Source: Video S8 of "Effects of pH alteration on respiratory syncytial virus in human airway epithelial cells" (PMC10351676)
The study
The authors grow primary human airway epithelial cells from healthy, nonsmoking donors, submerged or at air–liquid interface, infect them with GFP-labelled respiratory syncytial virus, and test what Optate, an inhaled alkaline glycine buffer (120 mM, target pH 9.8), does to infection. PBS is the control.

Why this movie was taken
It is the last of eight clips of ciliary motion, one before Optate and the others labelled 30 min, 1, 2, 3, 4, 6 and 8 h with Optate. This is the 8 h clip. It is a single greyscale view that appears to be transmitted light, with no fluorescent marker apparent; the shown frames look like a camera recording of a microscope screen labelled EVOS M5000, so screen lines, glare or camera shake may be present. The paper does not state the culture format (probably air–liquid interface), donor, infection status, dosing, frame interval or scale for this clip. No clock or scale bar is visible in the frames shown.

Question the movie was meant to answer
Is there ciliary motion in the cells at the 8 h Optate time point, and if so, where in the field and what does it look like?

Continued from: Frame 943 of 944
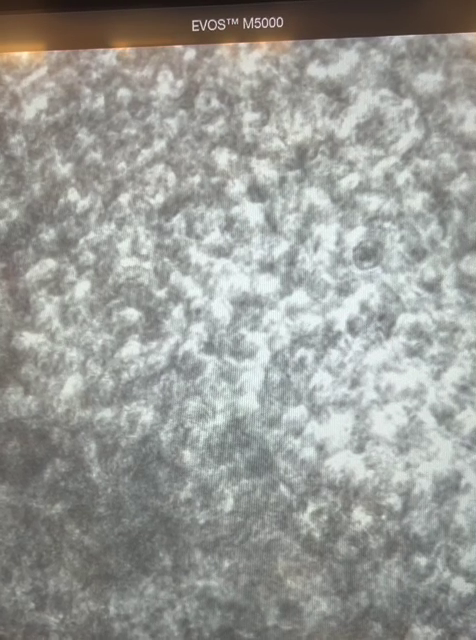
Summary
In a well-differentiated airway epithelium, multiciliated cells use ATP-driven axonemal dyneins to bend their cilia and move overlying mucus. Here the sheet, probably grown at an air–liquid interface, stayed intact through all 944 frames of the 8 h Optate clip, with no visible shedding or gap opening. The frame interval is not given, so I time events by frame number.

Two small patches flickered rhythmically over fixed cells, most likely from beating cilia. One, across the sheet from the ringed body, cycled every eight to nine frames from start to end. The other, beside the ringed body, cycled about every four frames for much of the clip; from about frame 830 it shook a small dark particle. Meanwhile a lumpy clump, probably mucus with debris or shed cells, glided across the sheet. It advanced until about frame 399, slid back until about frame 500, rested, then moved forward to the end, for a net distance of about seven ringed-body widths. A separate dark particle followed the same sequence. The ringed body, probably a tethered cell or droplet, rocked in place, shifted about half its width during the reversal, and returned by about frame 677.

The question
Yes, ciliary motion is very probably present at the 8 h Optate time point, but in few places. It looks like localised, repeated brightening and dimming, clearest across the sheet from the ringed body (whole clip) and beside it (early frames to about 677, and strongly at 830–941). The patches have different rates and the rest of the sheet lacks those rhythms, which argues against screen refresh or camera shake. Clear rhythm covers only about 1–2% of the analysed field. Single cilia are not resolved, and because I sampled every second frame, faster beats could be slowed in appearance; I would not quote a frequency. Quiet areas may be non-ciliated, out of focus or beating below this contrast. The moving texture near the middle (677–941) was the clump passing, not a fixed ciliated site.

Clips from the same series also show patchy rhythm. It covers more of the first clip, probably the one before Optate (about 11–14%), and about 5–7% at 6 h, but under 5% at 30 min, 2 h and 4 h. Fields, focus and image quality differ, so this does not show a decline or an effect of Optate.

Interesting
First, the clump, the separate particle and the ringed body reversed at nearly the same time while the far patch kept beating. Airway cilia do not normally reverse their stroke, so I think bulk fluid movement or mucus recoil drove the reversal. I am confident of the shared motion and moderately sure of this reading. Tracking beads at several heights, with and without reversible arrest of cilia, would separate flow from ciliary drive.

Second, surface material travelled far although rhythmic patches were sparse. In other human bronchial cultures, beads stay immobile in areas lacking ciliated cells, but well-ordered cilia covering 20–30% of the surface can drive mucus across a whole chamber (PMC5799192). Here either more cilia beat than this recording reveals, or passive flow contributes. High-speed imaging through the microscope camera, then acetylated-tubulin staining of the same field, would test this.

Third, the ringed body moved out and back while the clump went on, so it may be held by elastic mucus or a remaining cell attachment. Mucin staining, or gentle washing or mucolytic treatment while tracking it, could identify the tether. Effects of Optate itself need the same field filmed before and after dosing, PBS controls and measured surface pH.

